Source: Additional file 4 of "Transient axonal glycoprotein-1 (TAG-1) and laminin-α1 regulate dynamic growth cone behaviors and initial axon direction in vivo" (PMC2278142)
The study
The authors film the first axons to grow in the midbrain of living zebrafish embryos, those of the nucleus of the medial longitudinal fascicle (nucMLF), and test what the axonal cell adhesion molecule TAG-1 and the extracellular matrix protein laminin-α1 do in their growth.

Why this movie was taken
It shows a bashful (bal) mutant embryo, which carries a mutation predicted to truncate laminin-α1, for comparison with uninjected and TAG-1 morpholino embryos. The Tg(pitx2c:gfp) transgene labels nucMLF neurons, both cell bodies and axons, with GFP (white on black). Single panel, widefield fluorescence, 60× objective, yolk removed. Ventral view: anterior (rostral) is left, caudal is right, ventral midline is up. In normal embryos each nucMLF neuron sends one axon caudally on its own side. The excerpt begins at 18 hours post fertilization; one image per minute, played at ten images per second (about 196 distinct images, so roughly 3 h). No clock or scale bar is visible in the frames supplied.

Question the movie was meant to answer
How do nucMLF axons and their growth cones behave over time when laminin-α1 is defective, and where do they grow?

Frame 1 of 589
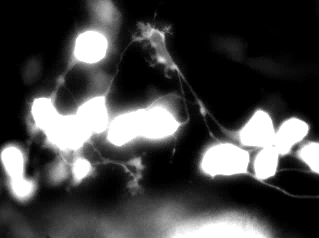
The nucMLF neurons are building the first axon tract of the midbrain. Each GFP-filled soma normally sends one axon caudally on its own side, led by a growth cone whose actin-driven filopodia and lamellae test the surroundings and whose microtubules consolidate the chosen path. Laminin-α1 helps form the basement membrane beneath the neuroepithelium; it gives integrins and other receptors a substrate and, in other neurons, changes how growth cones respond to guidance cues. The bashful mutation probably disturbs both, so the test is whether these axons still grow, and in which direction.

At 18 hpf, growth is well under way but its direction is already disordered. Thin axons from the rostral somata and from the more caudal cluster converge medially on a large, ruffled, filopodia-bearing mass close to the ventral midline, probably several growth cones in contact. The caudal neurons' fibres therefore run rostrally and medially, against the normal course. One axon from the middle somata loops before joining them. Laterally, fibres from the rostral group run caudally together and end in broad, lobed growth cones, while others continue caudally past the caudal cluster. Axon formation and outgrowth thus persist, and caudal growth is still possible; consistent steering seems to be what is lost. A still frame cannot show whether the medial growth cones are advancing or stalled.

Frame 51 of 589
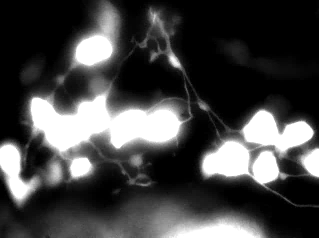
Over roughly 17 minutes the medial growth cones keep exploring and make only a modest net advance, toward the ventral midline rather than caudally. Their shared broad mass thins into separate strands with gaps between them. The rostral axon now shows its own small, spiky ending, still tethered to the front, which strengthens the idea that several growth cones were in contact. Behind them, the axons from the caudal and middle somata gather a compact swelling, probably cytoplasm collected as trailing lamella was withdrawn. Actin-driven protrusion therefore persists despite defective laminin-α1; selecting and consolidating a caudal path seems to be the weak step.

The lateral growth cones behave differently from each other: one lobe loses its protrusions and rounds into a bulb, while its neighbour reshapes and spreads caudally in a looped lamella. This looks like local pausing and reorientation, not general arrest. In the caudal cluster, a bead emerges on an axon beside a soma, perhaps a varicosity or another growth cone.

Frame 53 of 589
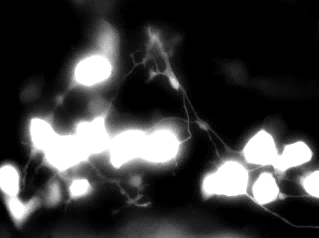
Within about a minute, the growth cones remodel their edges without extending their axons. The apparent movement of the whole field is a repositioning of the embryo or camera, because somata, axons and growth cones shift together. Measured against the neighbouring somata, the medial front has gained no ground toward the midline.

The lateral growth cone changes most clearly: its looped lamella opens into a few separate finger-like protrusions, while the rounded bulb beside it stays quiet. The small ending of the rostral axon also rearranges its filopodia, now including a tiny loop. Such rapid change fits actin turnover at the edge, with protrusions probably retracting unless adhesion and microtubule entry stabilise them. The axon shafts, the compact swelling and the bead in the caudal cluster essentially persist, so the consolidated parts are stable on this timescale. The defective laminin-α1 therefore leaves fast probing intact; one minute is too short to judge steering.

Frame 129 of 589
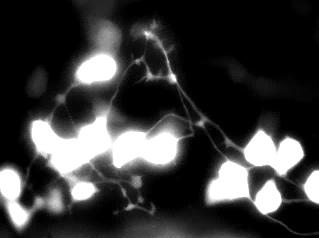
Over roughly 25 minutes the medial growth cones first consolidate, then begin to push toward the ventral midline again. The broad lamella between their strands withdraws, leaving a stout caudal-derived axon bundle with a bright, compact tip that spreads a hazy lobe rostrally, away from the normal caudal course. In the last few minutes a fine process also rises from this tip toward the midline. Earlier, a spike on the bundle's shaft reaches caudally for several minutes, then shrinks. The rostral axon stays linked to the bundle by thin bridges. Growth cones thus still adhere, stabilise shafts and probe several directions; without normal laminin-α1 they probably lack a persuasive caudal cue, though adhesion to one another could also hold them there.

The compact swelling first spreads into its side branch, then shrinks, so its cytoplasm was probably redistributed. Laterally, the growth cone keeps exchanging fingers and ends with a hooked tip and almost no net caudal gain, while the bulb persists.

In the caudal cluster, the bead flattens into its axon, favouring a transient varicosity over a growth cone. Nearby somata also reshape, one tapering medially, so the cell bodies remain mobile.

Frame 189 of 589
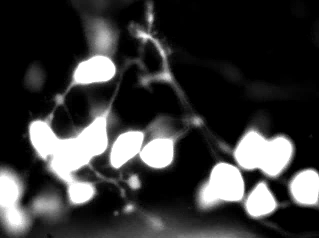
Over about 20 minutes the medial growth cones keep advancing, toward the ventral midline rather than caudally. The fine process from the bright tip lengthens to the edge of the field within the first 12 minutes or so and ends thicker and beaded, so cytoplasm has entered it; microtubules have probably followed. The bright tip behind it stays put and still sends a lobe rostrally, so the rostral bend was not a final choice for all of these axons. Whether this process crosses the midline cannot be seen.

A knob-ended bud grows mainly laterally from the bundle's swelling for several minutes and then goes, and short caudal-pointing spikes come and go along the shaft. Neither becomes a lasting axon, so probing occurs without being consolidated.

Laterally, the growth cone straightens its hook within minutes, then creeps caudally and laterally by about a third of a soma diameter with an enlarged tip, while the neighbouring bulb remains quiet. Faulty laminin-α1 thus still permits extension in divergent directions. The caudal cluster's fading fibres at the end reflect a focus shift, not retraction.

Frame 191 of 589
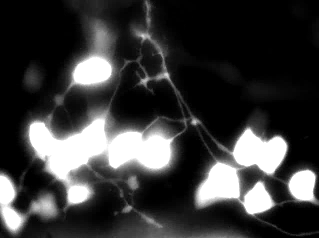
The axon network is essentially unchanged over this single minute. A return to sharper focus brings fibres back into view rather than new growth, since axons could not extend this far so quickly. Fine processes again link the caudal somata, and one fibre continues caudally out of the field, confirming that their earlier fading was not retraction. At least one caudal course has therefore been kept in this mutant.

The refocused view also shows that the bundle is not simply caudal-derived. Two fibres from the caudal somata meet at a bead well behind the bundle's swelling; the looped process from the middle somata reaches this bead, while a second process from the middle somata turns a sharp corner and runs up beside the caudal-derived strand. Axons from separate neurons thus share one medial route, probably adhering to each other, so one early error could be followed by several.

The bundle's side branch ends in a star of filopodia touching the rostral axon's fork, which suggests a growth cone still probing there. The process toward the midline persists, its end at the edge of the field, so its advance cannot be judged. The lateral growth cone's caudal tip resolves as a slender taper.

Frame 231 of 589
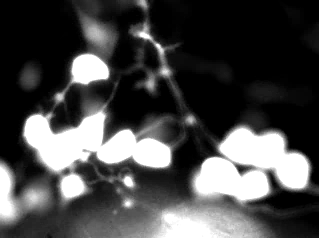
Over about 13 minutes the medial growth cones keep testing other directions without leaving their route toward the ventral midline. The bright tip repeatedly spreads and withdraws a feathery rostral lobe, consistent with fast actin turnover. Partway along the shaft, a tuft of caudal spikes fans out, condenses into a bright bead, and late in the interval sends out a longer, forked spike caudally. As with the earlier caudal spikes, it will matter only if microtubules enter it. The bundle's side branch thins briefly, then fills into a broad web joining bundle and star, so cytoplasm moves readily into this contact. Its paler look at the end coincides with blur, and which axon owns the star is uncertain.

The lateral growth cone advances by about a quarter of a soma diameter; its taper rounds into a compact bulb on a thin shaft, suggesting a pause. Its final fading coincides with defocus and lateral glare, so retraction cannot be inferred. The long caudal fibre likewise persists, then blurs.

The caudal somata seem to crowd together and the lateral ones to shift medially. The whole field drifts and loses focus at the same time, so tilting of the embryo is a likelier cause than cell migration.

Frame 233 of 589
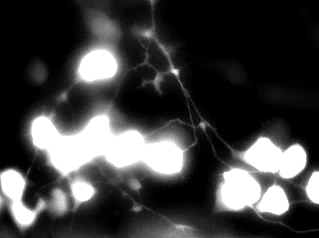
The axon network has not clearly grown in this one minute; a different, sharper focal plane mainly shows how it is wired. The lateral axon reappears, running caudally past the two quiet bulbs to a flattened, tapered growth cone. Its tip lies about half a soma diameter beyond its last clear view some three minutes earlier, so it had probably been extending behind the glare rather than retracting, although a fine taper could simply have been hidden. The long caudal fibre from the caudal cluster is also intact. Caudal-directed axons therefore coexist with the misrouted medial ones.

The medial bundle resolves into at least two strands. The corner-turning process from the middle somata runs up beside the strand carrying the caudal-cluster fibres and joins it well short of the side branch. The looped process touches the first strand and reaches the bead on the second, supporting adhesion between neighbouring axons as one reason they share this route. The star of filopodia clearly bridges the bundle and the rostral axon's fork.

The bundle's caudal spike is now only a faint blur, so its withdrawal is uncertain. The caudal somata are again distinct, which confirms that blur and tilt produced most of their apparent merging.

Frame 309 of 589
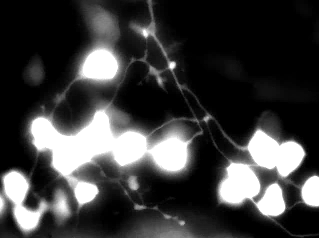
Over about 25 minutes the medial growth cones turn more of their effort caudally without leaving their route. From about 91 minutes the star's caudal finger lengthens to about three quarters of a soma diameter, spreads a small fan at its end, and is still there when the fan has narrowed to a point, although it is not yet an axon. On the shaft, the swelling beside the star condenses into a round, bright bead. The process toward the midline persists, its base broadened, with its end out of view.

The rostral axon and the looped fibre from the middle somata become smooth arcs, as tension would produce; their greater brightness is mostly recovered focus. The medial caudal soma's axon likewise comes into focus with its rostral-medial course unchanged. The bundle's strands part over a longer stretch near the caudal cluster while staying joined farther on, which suggests their adhesion is adjustable.

Laterally, the growth cone holds its ground until about 87 minutes, then draws back by nearly half a soma diameter, leaving a beaded shaft with a compact end bulb. Spiky side branches meanwhile sprout medially and caudally from the shaft behind it. This fits partial collapse with renewed probing from the shaft. The long caudal fibre persists, so caudal growth remains possible but inconsistent.

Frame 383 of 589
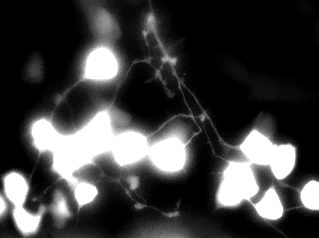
Over about 25 minutes the growth cones redistribute cytoplasm and rebuild protrusions more than they visibly lengthen their axons. At the medial front, the bright tip gives up its rostral lobe around 120 minutes as a diffuse swelling forms on the shaft leading to the midline. Either cytoplasm has shifted forward, or the growth cone that had been probing rostrally has turned onto this shaft. The process beyond runs out of view, so its advance cannot be judged. The shaft's compact bead opens into a spiky patch from about 118 minutes, suggesting that consolidated axon can become protrusive again. The star's caudal finger bends toward the bundle, nearly touching it, then straightens and persists with a blunt tip, the most sustained caudal probe so far.

Laterally, the growth cone loses its terminal bulb, pulls back slightly, then rebuilds with medially pointing filopodia: its stall was not permanent collapse.

The medial caudal somata shift rostrally while their axons bow and kink, as if slackened, fitting cell or tissue movement. One fibre now appears to pass over the lateral caudal soma toward the medial somata, leaving its origin uncertain.

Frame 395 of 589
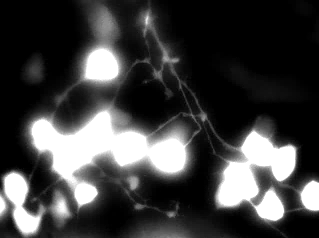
Over about four minutes the axons reshape their protrusive sites while keeping the same routes. On the medial path, the diffuse swelling nearest the midline gains a bright, narrow core and becomes a spindle. Its cytoplasm has probably gathered into a thicker core, as when a growth cone's lamella consolidates, although a slight focus change could sharpen it too. The process beyond it runs out of the field, so whether its tip is growing cannot be seen.

The spiky patch on the bundle resolves into one blunt, caudal-pointing finger, so the shaft is still protrusive there. The star's caudal probe keeps almost the same length but repeatedly reshapes its end, from blunt to pointed to a small fan. Caudal exploration thus recurs at two nearby sites without yet producing an axon.

The looped fibre from the middle somata changes from a smooth arch to straighter segments with a sharp corner, suggesting tension between local attachments. Laterally, the growth cone rounds its tip and turns over its filopodia without advancing. The caudal somata and their axons hold their arrangement.

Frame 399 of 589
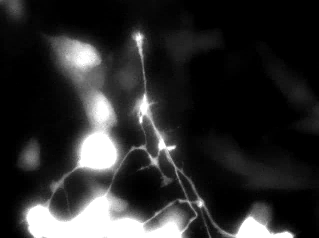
The leading medial axon has grown well past the bright spindle, toward the ventral midline, and ends in a small, compact growth cone. Repositioning of the field, with brighter signal and sharper focus, brings this tip into view; the axon did not extend that far in about one minute, but grew there while its end lay outside the field. A slender shaft leads about two soma diameters from the spindle to a tip with only short protrusions, and no caudal turn is visible. Defective laminin-α1 thus allows sustained medial growth; whether the axon crosses the midline remains uncertain.

The spindle, with filopodia along its sides, now appears as a protrusive swelling behind the tip, perhaps a second growth cone following the same shaft. The blunt finger on the bundle persists, and the star's caudal probe ends in a small fan, so caudal exploration continues without forming an axon. The lateral growth cone is outside the view.

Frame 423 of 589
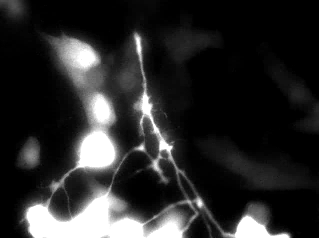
The leading medial axon pauses over about eight minutes: its tip gains almost no ground toward the midline, while its growth cone loses its short side protrusions and becomes a streamlined, brighter taper. Cytoplasm has probably moved into a narrower core, which could precede either renewed extension or a stall. The spindle behind it keeps renewing its filopodia, supporting its reading as a second protrusive site.

A bright bead at the base of the spindle spreads into the strand leading back to the rostral axon. Swellings then appear progressively nearer the rostral fork, which brightens last. This suggests backward movement of cytoplasm or of a retracting ending, although successive local swellings could look similar.

Caudal probing remains unproductive. The bundle's blunt finger briefly swells, then shortens into a spiky patch, while the star's fan condenses into a thicker stub without advancing. The looped fibre from the middle somata smooths again, so its earlier corner was a temporary change in tension or attachment.

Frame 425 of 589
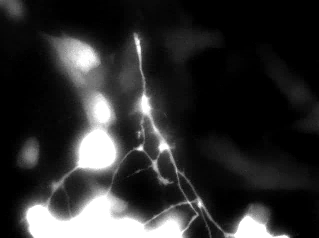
Over about one minute the medial growth cones remodel their side protrusions and contacts while the axons keep their routes. The leading tip gains no ground toward the midline, so its pause continues.

The bundle's spiky patch draws in its caudal spikes and becomes a compact bead. The small cross-bridge beside it disappears, leaving a single link to the star. Such rapid loss fits filopodia that were adhering only weakly, probably without microtubules inside.

The star turns its blunt stub more sharply caudally and ends in a fine finger, while its thin rostral-lateral process becomes longer and clearer. It is therefore probing two directions at once, still without committing to an axon.

The strand between the spindle and the rostral fork thins, and a small spiky tuft now stands off its side. Cytoplasm has probably drained from the strand, consistent with the earlier suggested backward movement, but the tuft shows that it can still protrude locally.

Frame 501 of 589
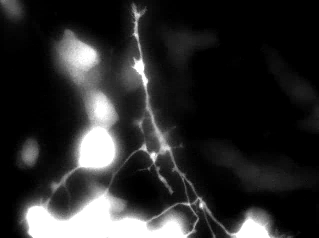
The leading medial axon resumes growing toward the ventral midline, gaining most of a soma diameter over about 25 minutes. Its growth cone first stays streamlined, then splays into filopodia and advances unevenly, ending forked. Defective laminin-α1 therefore still permits renewed protrusion and extension, without the normal caudal turn; midline crossing is not shown.

The spindle advances about as far along the same shaft, while the junction with the rostral strand stays behind. This strongly supports a second growth cone following the first axon, probably using its surface as an adhesive track, rather than a fixed swelling. It briefly thrusts a spiky lobe rostrally, then draws most of it back and keeps to the shaft.

The bundle's bead spreads into a hazy patch with new caudal spikes. The star lengthens its caudal probe, through a forked stage, into a slender process as its rostral-lateral process shortens. Caudal growth is thus gaining modestly there, but is not yet a committed axon.

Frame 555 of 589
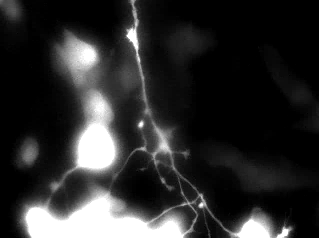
The two medial growth cones keep advancing toward the ventral midline, in turns. Over about 18 minutes the leading tip first pauses or slips back slightly, then extends out of the field. Its follower stretches along the shaft, pauses with side filopodia out, then moves on, gaining nearly a soma diameter overall. Growth in pulses along a shared shaft supports following by adhesion to the first axon. Midline crossing remains unseen.

The rostral fork's tufted strand first spreads a small fan, touches the shaft intermittently, then loses its filopodia and condenses into a bright bead apparently separate from it. This fits a small growth cone collapsing or retracting after weak adhesion.

Caudal probing continues at neighbouring sites. The star's caudal process reaches farther midway, its frilled end coming close to the strand from the middle somata, then draws back to a thin, hooked end, so that gain was not consolidated. The bundle's patch broadens into a lamella with medially and caudally pointing extensions, and its caudal finger acquires a small fan with little net lengthening. Beside the caudal cluster, a bright, filopodia-bearing process emerges medially, probably another growth cone, though its parent neuron is out of view.

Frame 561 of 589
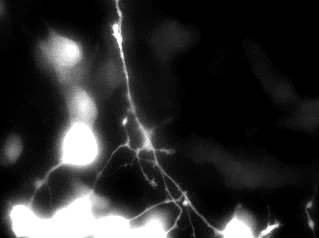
Over about two minutes the growth cones mostly rebuild their protrusions while the axon routes hold. The midline-directed follower draws in its side filopodia and becomes a narrower spindle, with almost no gain relative to nearby somata, so it is pausing between pulses. The leading tip stays out of view.

The bundle's patch trades lamella for one long, thin filopodium pointing caudally and medially, while its caudal finger folds its fan into a blunt tip. Probing therefore switches form quickly without yielding a caudal axon. The collapsed ending beside the shaft now tapers toward it, so a fine tether may remain.

At the caudal cluster, the stubby process turns caudally and lengthens slightly, keeping a thin medial filopodium. Repositioning of the field brings a beaded fibre into view farther caudally; it is not new growth, and its origin is unknown. The fine side branch on the medial rostral neuron's axon, which runs laterally, is sharp again. It has kept this course since the start, so stable side branches coexist with the short-lived probes, although it could also be a neighbour's fibre crossing there.

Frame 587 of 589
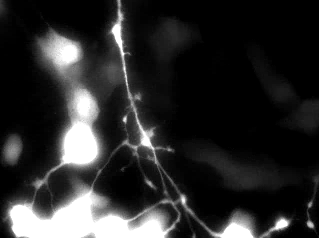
Over about nine minutes the axons keep their routes while branch-like protrusions come and go along the shafts. The midline-directed follower condenses into a brighter spindle after a brief rostral forked stage, without measurable gain. Behind it, the shaft sends out a caudal filopodium, and near the rostral strand's contact fine spikes build into a small ruffled tuft. Consolidated axon can therefore still restart actin-driven protrusion in the caudal direction.

The rostral strand's bead thins as the strand broadens against the shaft, then re-forms with a fine link remaining. This supports a real tether and weakens the idea of simple retraction. The bundle's patch withdraws its long filopodium late and compacts; its caudal finger and the star's caudal probe gain little.

Beside the caudal cluster, the process edges caudally, trading its spiky end for a round bulb on a thin shaft, as in a consolidating or pausing growth cone. With defective laminin-α1, caudal probing recurs, but these medial axons have not turned caudally by now.

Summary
NucMLF neurons each send out an axon led by an actin-driven growth cone; microtubules then stabilise the chosen path. Laminin-α1 normally supplies basement-membrane substrate and may modify how growth cones read other cues; in other neurons laminin changes responses to netrin, ephrin and slit (PMC11666240). At 18 hpf (0 min), axons from rostral, middle and caudal somata already converged medially, while other axons ran caudally. For about 40 min the medial growth cones mainly explored and condensed into a shared bundle. A thin process then rose toward the ventral midline and reached the field edge by about 54 min. When the field was repositioned at 132 min, a long axon with a compact tip was visible; it paused, resumed by about 150 min and left the view near 178 min. A second growth cone, which settled on the same shaft around 120 min, followed it. The medial front advanced at least about three soma diameters. Caudal protrusions recurred but did not become axons. Laterally, one growth cone gained about one and a half soma diameters caudally by 86 min, then slipped back to about one by 128 min. Axon growth therefore persisted while its direction was inconsistent.

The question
The movie answers partly. In this bal mutant, growth cones remain motile, extending, pausing, retracting and reshaping within minutes. Several axons grow toward the ventral midline instead of caudally (frames 1, 129–189, 399–425, 501–587), and fibres from the caudal cluster run rostrally as well as medially (frames 1, 383). Other axons still go caudally, including the slow lateral one and a long fibre beyond the caudal cluster (frames 1, 191, 233, 383). Repeated caudal probes fail to take over (frames 275–587). In the study's uninjected-embryo movies, axons gather into a narrow caudal tract, and one growth cone that strays outside the nucleus gets only about a soma diameter away before it retracts and joins a neighbour; here the stray axon keeps going. In another bal movie, however, a stray growth cone does join neighbouring axons, so outcomes vary. Midline crossing is not seen. A few embryos cannot show how often errors occur or prove that laminin loss directly causes them.

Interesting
First, a second growth cone follows the misrouted leader along the same shaft (frames 369–587). Adhesion could spread one early error to several axons. The following itself is fairly clear; its mechanism less so. Label single neurons in different colours, laser-ablate the leader, and deplete TAG-1 in bal embryos.

Second, established shafts become protrusive again, and the star and the bundle send caudal probes that stall (frames 275–587). These axons may still detect a caudal cue but fail to stabilise the response. The probes are clear; the explanation is tentative. Image actin and microtubule plus ends together, and supply laminin locally.

Third, caudal and medial courses coexist among neighbouring neurons. Direction may depend on soma position, birth time or patchy remaining matrix. The divergence is clear, its cause unknown. Trace single axons from first sprouting, stain the basement membrane afterwards, and transplant neurons between wild-type and bal embryos to separate cell from environment.

